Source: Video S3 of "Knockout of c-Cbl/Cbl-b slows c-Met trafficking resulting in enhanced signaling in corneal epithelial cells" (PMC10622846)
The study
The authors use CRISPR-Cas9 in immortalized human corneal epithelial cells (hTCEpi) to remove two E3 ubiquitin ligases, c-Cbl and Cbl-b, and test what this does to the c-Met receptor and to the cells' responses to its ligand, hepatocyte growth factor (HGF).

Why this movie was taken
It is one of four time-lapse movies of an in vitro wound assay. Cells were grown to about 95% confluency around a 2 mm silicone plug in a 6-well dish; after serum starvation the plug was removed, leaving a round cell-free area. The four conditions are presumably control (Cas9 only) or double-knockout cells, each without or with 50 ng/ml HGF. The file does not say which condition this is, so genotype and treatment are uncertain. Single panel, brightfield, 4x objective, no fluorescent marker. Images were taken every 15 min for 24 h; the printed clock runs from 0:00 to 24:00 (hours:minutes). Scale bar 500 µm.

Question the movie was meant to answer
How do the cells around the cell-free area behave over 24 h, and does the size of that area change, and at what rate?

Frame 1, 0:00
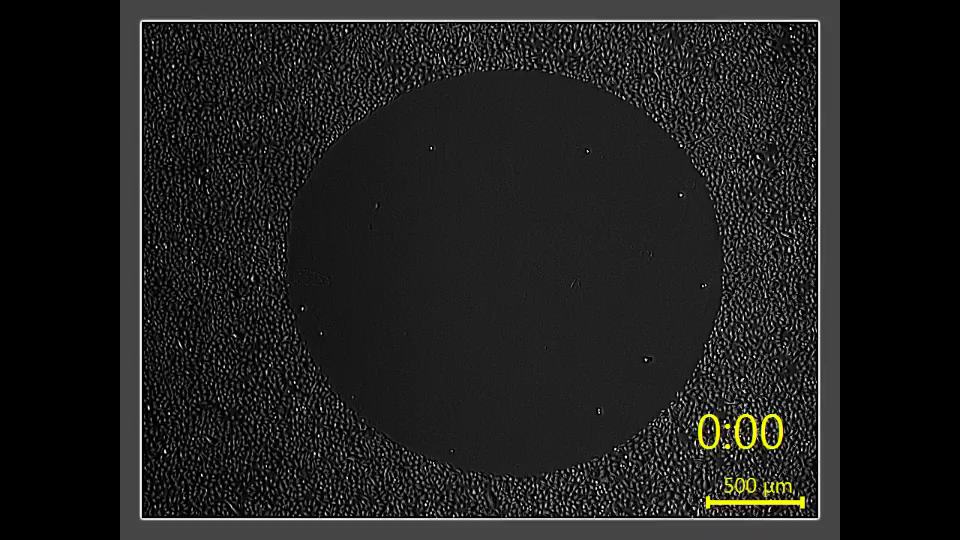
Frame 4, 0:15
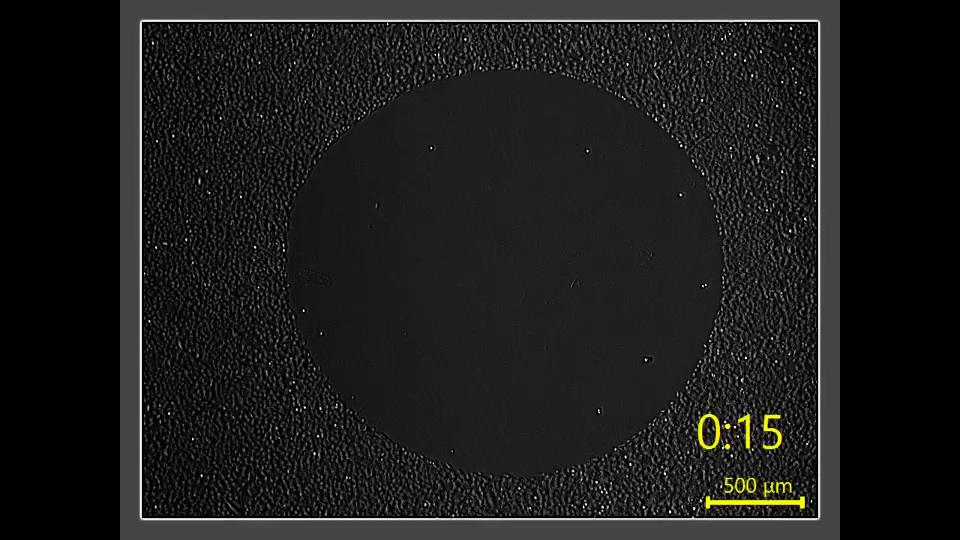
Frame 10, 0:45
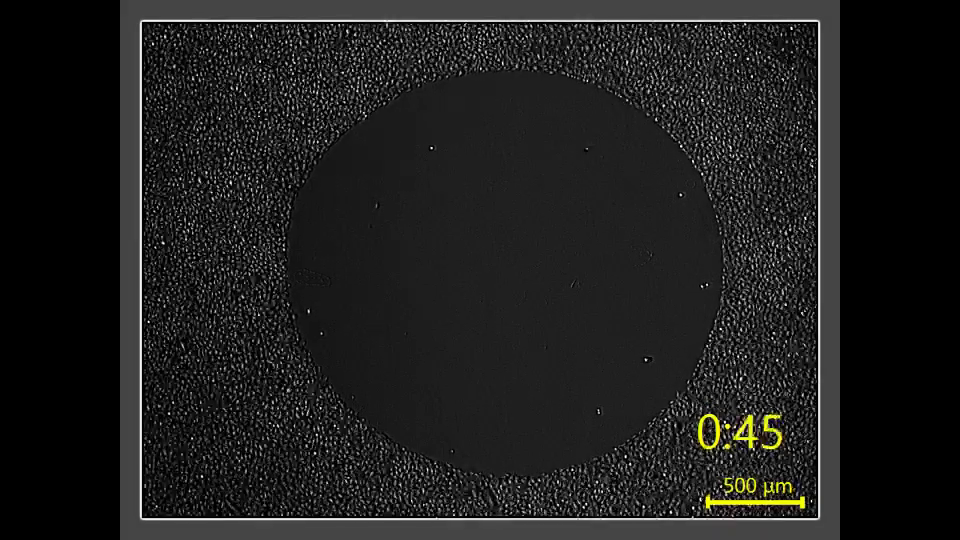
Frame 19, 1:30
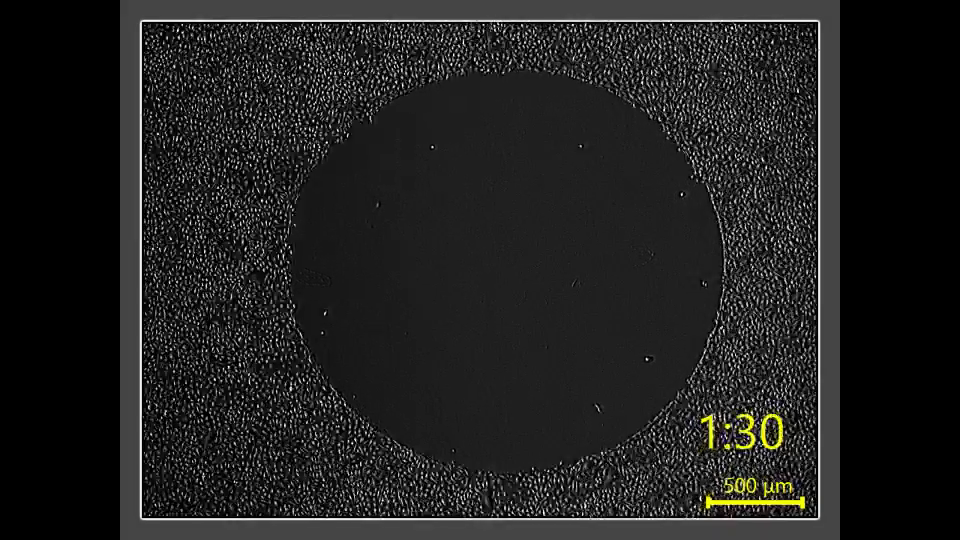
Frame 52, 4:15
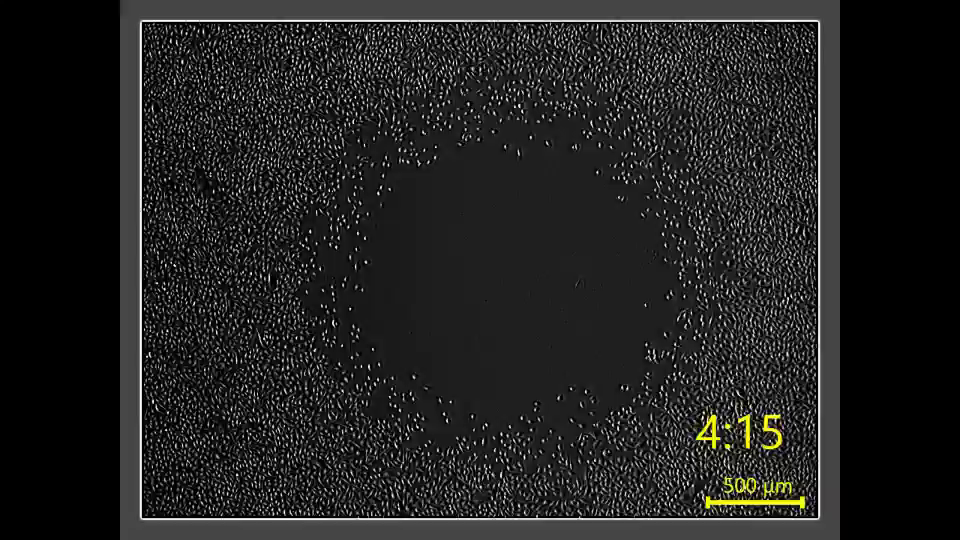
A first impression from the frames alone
The sheet becomes mobile everywhere at once, about an hour before the margin advances. Frames: between 0:15 and 1:30 the cell arrangement becomes unrecognisable over 15 min, as much several hundred micrometres behind the margin as beside it. The margin itself stays smooth and nearly still until about 1:45-2:00. Established: in other epithelia a free edge starts motility through an ERK wave that moves inward with a delay. Inference: a bath-borne stimulus (HGF on c-Met, an EGFR ligand, or the medium change) unjams the whole sheet, and the free edge later only gives direction. Activation and edge invasion would then be separate steps with different clocks.

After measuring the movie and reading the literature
Whole cell sheet mobilises before wound edge advances
In the one movie of corneal cells lacking both Cbl proteins and given HGF, cells across the whole visible sheet lost their arrangement within about 30-45 minutes, before the wound visibly shrank, while the three comparison movies showed at most a much milder change at that stage.

The movie is Cbl/Cbl-b double-knockout (DKO) cells with 50 ng/ml HGF; the supplement's layout page identifies all four fields. The cause of what follows cannot be tested here: there is one field per condition, no DKO+HGF sheet without a gap, no inhibitor, and 15-minute sampling.

The first reader said the whole sheet becomes mobile at once, about an hour before the margin moves. The pixels bear this out. I compared each image with the next in small tiles at known distances from the margin. The pattern is first well preserved (correlation about 0.75), falls to about 0.53, then 0.37, and within an hour or so approaches the level of unrelated tiles (0.23). The fall is alike from 60 µm to over 450 µm behind the edge and in all four quadrants; the outermost 60 µm keeps its pattern slightly better. The median margin has moved 5 µm by 1:15 and clearly advances only after about 1:30.

Focus does not explain it. The DKO field without HGF has a larger initial contrast drop yet keeps its pattern, and even strong simulated blur leaves 0.59. Debris in the gap mostly stays matched, with some exceptions. Simulated warps need displacements of roughly 10-20 µm per 15 min.

Strong early loss appears in 1 of 4 movies: 85% of tile comparisons in DKO+HGF, against 0.8% in Cas9+HGF, 5.5% in Cas9 without HGF and none in DKO without HGF. The contrast is not all-or-none. Both Cas9 sheets loosen mildly everywhere, the untreated one to 0.58, so handling may contribute. S3 is also already lower in its first step, so onset may precede filming.

One part of the interpretation fails. Direction does not come only later: matched tiles near the margin drift inward at about 15 µm/h by 0:30-0:45, with less drift at depth. This rests on the minority of tiles that still match. Mobilisation and guidance look like overlapping processes rather than successive steps.

The likeliest cause, inferred, is strong c-Met signalling without Cbl. The paper's blots show over twice the Met phosphorylation in DKO at 30 minutes but similar ERK phosphorylation, which differs mainly later.

The paper plots gap area only, with no point between 0 and 4 h. Bath mitogens are known to activate whole sheets (PMC6131553, PMC9371707), and HGF to mobilise distant cells, there layer by layer from the front (PMC3435317). What is left as new is the early, sheet-wide response in this one DKO+HGF field: a new case of a known kind, needing replication.

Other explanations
1. Well, batch or clone peculiarity of this one DKO+HGF field (temperature, starvation depth): cannot be excluded at n=1. Against: starting density is matched, and closure fits the paper's N=15 DKO+HGF group. About 20%.
2. Medium change, rinse or plug removal alone: all wells had these (Methods). For: S2 and S1 loosen mildly too. Against: none of the three approaches S3's level, and S4 (same genotype) stays still. About 7% as sole cause.
3. A very fast edge-launched wave crossing the view (about 500 µm) in under 15 min: not excluded by sampling. Against: the edge band keeps its pattern best, though edge tiles may simply be more coherent (also seen in S2). About 5%.
4. Shape or brightness flicker without translocation: single cells cannot be followed at 15 min and about 5 µm/px. Against: tiles still matched at 0:30-1:00 moved about 15-32 µm/h (selected subset), and cells disperse individually from about 2:30. About 5% as full explanation.
5. Refocus or contrast change: contrast changes in S3, and some debris matches less well. Against: S4 changes more at first without decorrelation; even blur sigma 2 leaves 0.59; loss lasts about 8 h. About 3%.
6. The first reader's strict sequence, 'the free edge later only gives direction': not supported, since drift near the margin starts within the same 15-45 min.

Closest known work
NEAREST: PMC3435317 (opened), velocity against distance in HGF-treated wounded DA3 cells. Same: HGF mobilises cells deep behind the edge. Differs: front cells move first and distant cells join layer by layer; no Cbl manipulation in the passages read.
PMC9371707 (opened): serum raises traction and stress across the whole HaCaT sheet, peaking at 10-30 min, while sheet motility follows as it decays. Closest for rapid sheet-wide onset; the early readout is force, the stimulus serum.
PMC6131553 (opened): serum re-stimulation of starved keratinocytes gives sheet-wide, EGFR-dependent motion without a wound; peak at 8-16 h.
PMC5379206 (opened): HGF on MDCK islands raises speed and lowers neighbour correlation; cites HGF inducing leader-like cells over the entire sheet. No Cbl or early onset timing in the passages read.
PMC12866692 (opened): EGF-induced flocking begins several hours after EGF and needs transcription.
PMC3056603 (mobilisation back from the edge): requested, not available. PMC4109844 and PMC8548211: abstracts seen only.
LEFT AS NEW: sheet-wide rearrangement within 30-45 min of the first image, in the one HGF-treated Cbl/Cbl-b-deficient sheet and not at that strength in its three comparisons. No search returned a Cbl/Cbl-b knockout paper measuring motion inside an epithelial sheet; the searches are limited to open papers' titles and abstracts.

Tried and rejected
Refocus/contrast (S4 comparison, blur test, debris), global drift (median shift at most 1 px per step in the eight steps checked; search allows 6 px), frame duplication (only distinct images used), density or texture differences (matched at start), medium change as sole cause (three other wells). Margin-first loss of pattern was tested by distance bins and sectors and not found; margin-weighted directional drift was found. PIV speed in S3 after about 1:15 was abandoned: matching sits near the null, so absolute speeds are unknown. Later NCC dips near 6 h in S1 and S2, and brief late spikes after about 17 h, were noted but not analysed.

